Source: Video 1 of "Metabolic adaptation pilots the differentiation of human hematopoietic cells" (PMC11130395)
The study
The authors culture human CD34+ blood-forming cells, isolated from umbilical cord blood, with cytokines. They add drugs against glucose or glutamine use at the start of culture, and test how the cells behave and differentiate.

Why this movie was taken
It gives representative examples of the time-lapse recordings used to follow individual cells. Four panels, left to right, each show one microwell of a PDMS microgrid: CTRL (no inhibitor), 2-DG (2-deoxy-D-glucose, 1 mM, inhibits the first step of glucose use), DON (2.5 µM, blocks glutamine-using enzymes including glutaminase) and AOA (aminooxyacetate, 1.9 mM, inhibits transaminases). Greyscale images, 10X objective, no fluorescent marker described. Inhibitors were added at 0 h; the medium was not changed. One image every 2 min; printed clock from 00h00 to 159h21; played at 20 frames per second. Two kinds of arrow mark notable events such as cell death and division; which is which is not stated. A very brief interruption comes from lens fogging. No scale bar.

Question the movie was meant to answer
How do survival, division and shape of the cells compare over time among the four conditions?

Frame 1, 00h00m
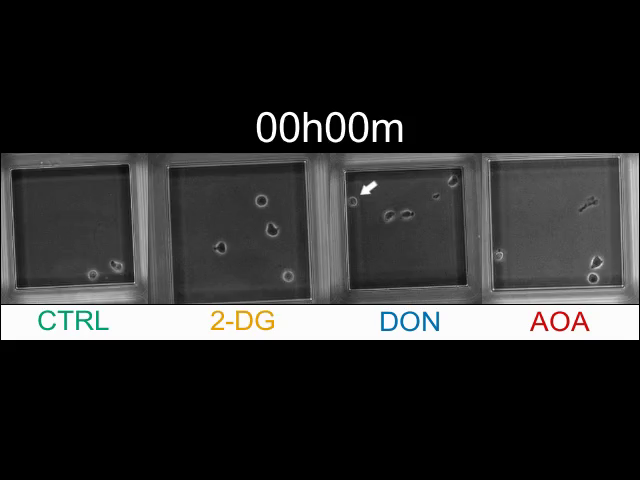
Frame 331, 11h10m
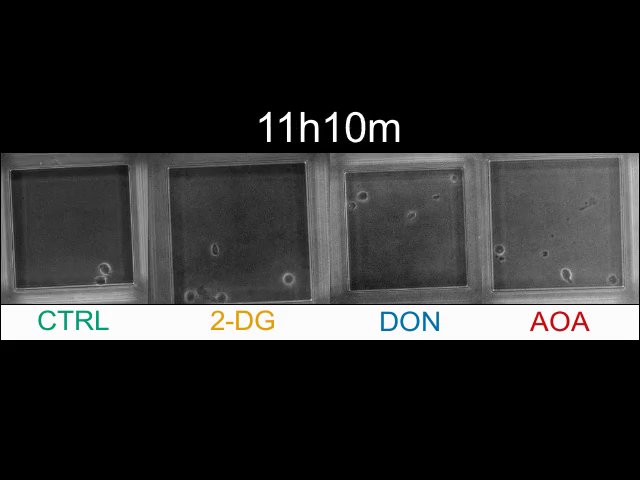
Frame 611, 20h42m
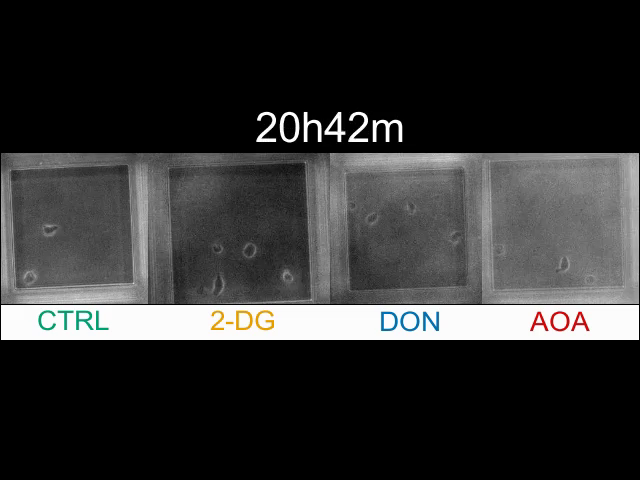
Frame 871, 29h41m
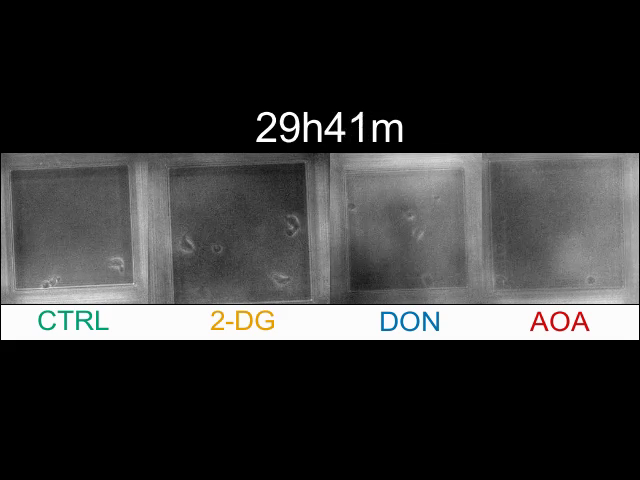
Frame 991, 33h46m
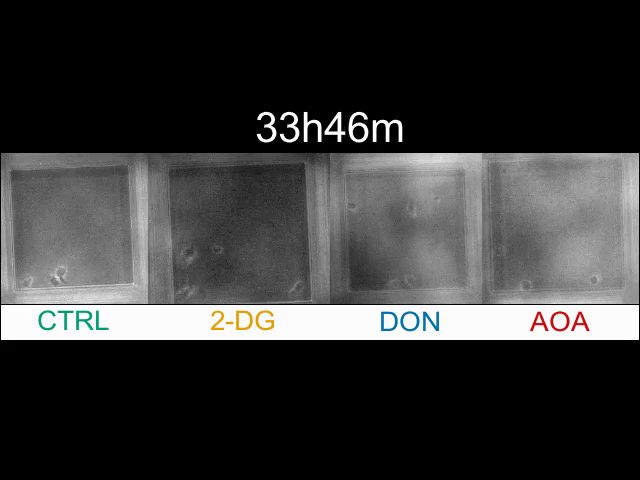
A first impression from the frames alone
One DON cell seems anchored by its trailing knob to a single spot for about 100 h, and a daughter appears to keep the anchor. Seen: in nearly every contact-sheet frame from 0 h to 104h36 a living cell occupies the same spot, while the other DON cells roam the well. Once the fog clears, its dark knob stays in nearly the same place by eye while the body swings round it: to the right at 86h37, to the left at 90h58 and 92h04, below at 77h21. At 104h36 two daughters lie end to end, joined close to that point. At 109h13, 111h57, 118h13 and 122h51 a cell still has its knob about there; by 127h28 the spot is empty. The notes recorded a near-stationary cell from about 29 h but not a fixed pivot. Inference: the uropod-like knob works as a long-lived tether (strong adhesion or a retraction fibre stuck to the PDMS), so the cell crawls on a leash, and the adhesion may be inherited at division. A sticky surface flaw, or debris gripping the knob, is the main alternative. Identity is least certain in the fog (about 20 to 57 h).

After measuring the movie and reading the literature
Blood progenitors swing around a stuck tail
In one movie, a drug-treated human blood-forming cell circled one fixed spot by its tail knob, clearly for about two days before it divided and probably in a descendant for one day after, and one untreated cell did the same for about 14 hours.

Polarised CD34+ blood progenitors crawl with a broad front and drag a compact rear knob. What cannot be shown comes first: fog hides the knob from 0 to 57 h, only every 8th frame was decoded, and no adhesion marker was imaged. So the full 100-h tether, the cell's unbroken identity and the molecular cause are untested.

What is seen is one DON lineage held at one point. After the fog, a cell lies within 2 px of it in 251 of 256 usable frames until about 127.5 h. Its centroid visits every direction and is no farther from its starting position after a day than after half an hour. Confinement does not prove a pivot, so I asked whether the dark knob itself returns to the point. Before division it does in 50% of 149 single-cell frames, against at most 20% when the knob is rotated about the cell centre; after division in 38% of 65, against at most 22%. Windows 2100-2361 and 3089-3400 exceed the null only narrowly, and the knob is not detected there in 33-65% of frames per window. The earliest mask-coverage window does not beat its null. A confined 2-DG cell fails the knob test throughout, so the test is not fooled by a cell that merely stays put.

At about 103.8 h the cell rounds over the point and divides. The bridge lies on or near it, and one cell remains. This is 1 of 1 division. For the next hour or more the tip is often off the point, so re-sticking is as likely as a kept attachment, and a swap with a touching neighbour is possible.

The first reader treated this as one unusual DON cell. In the untreated well, one cell pivots on its knob for about 14 h (78% against 28%); a second, 5-h case is borderline (59% against 53%, 17 frames). The drug is therefore not needed. One well per condition says nothing about frequency.

The 14-h CTRL pivot coincides with a permanent dark speck, which favours gripped debris or a surface flaw. The DON point shows no speck after release, so visible debris is not required.

The paper reports survival, division and shape switching, and Fig 1 shows no tracks. Neutrophil uropods that stay anchored when retraction fails are known. New here are progenitors, hours to days, full circling, and a division over the anchor: a real, modest extension of a known kind.

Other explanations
1. Knob grips debris or a surface flaw (about 45% as the local cause; compatible with a stuck rear). For: the 14 h CTRL pivot sits on a permanent dark speck at (53,200), 0.91-0.94 of background in empty frames before and after. Against: no speck at the DON point in any of five windows after release, and none by eye at the short CTRL site. A transparent flaw or debris carried off is untested.
2. Different cells occupy the spot in turn (about 20% for at least one swap). For: fog; 16-min gaps; the mask is merged with another cell in 28 of 242 DON frames outside division (11/160 before, 17/82 after). Against: no frame without a cell there (0/242).
3. Re-sticking after division rather than a kept attachment (about 50%). For: weaker, off-point tip at 3097-3145 and weaker knob score at 3089-3400. Against: the bridge itself lay at the point.
4. Midbody or bridge remnant holds the daughter (about 25%, second phase only). For: bridge position. Against: cannot explain the mother's phase in the record.
5. Confinement without pivot (about 5%): rejected by the knob test overall, but it cannot be excluded before 57 h.
6. Dying cell (under 3%): it changes shape and divides.
7. Drift or crop artefact (under 2%): slow drift measured on debris and removed.
8. DON effect (under 5%): a CTRL cell does it too.

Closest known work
Nearest opened: PMC3808352 (passages). Filamin-A-null neutrophils fail to retract the tail, and it cites MLCK-inhibited neutrophils whose uropod stays 'tightly anchored to the substratum'. Same: rear stuck, front active. Different: neutrophils, a genetic or drug defect, minutes. Left as new: untreated and DON-treated CD34+ progenitors, hours to days, full circling of a point, a division over it.
PMC5531424 (passages; its movies not seen): same laboratory; polarised CD34+ cells with CD133-bearing uropods move and switch shape; no fixed pivot in the passages read.
PMC8058417 (passages): T-cell rear is more adhesive through VLA-4 and captured beads are drawn to the uropod; a possible mechanism.
PMC2794375 (passages): uropod adhesion molecules and flotillins; CD34+ cells filmed; no tether in the passages read.
PMC10431918 and PMC13694715 (not opened, openings only): uropod detachment failure in extravasating leukocytes.
Searches in checks gave no days-long pivoting progenitor.

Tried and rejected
First segmentation locked onto static debris at (432,192); its numbers are discarded. Unregistered masks gave false 'missing' frames under arrow overlays. CTRL coverage in a check (0.64 vs null max 0.57) was spoilt by arrows and crowding and is replaced by a check. The 2-DG lower-right cell stays in one area but fails the knob test, so it is not counted. The CTRL cell at panel (78,105) is mostly round and static, not a pivot. The short CTRL case was downgraded from a repeat to borderline after a check. Not possible: tracking at 2 min (only every 8th frame decoded), adhesion staining, bare-surface imaging at the DON point before the cell arrived.

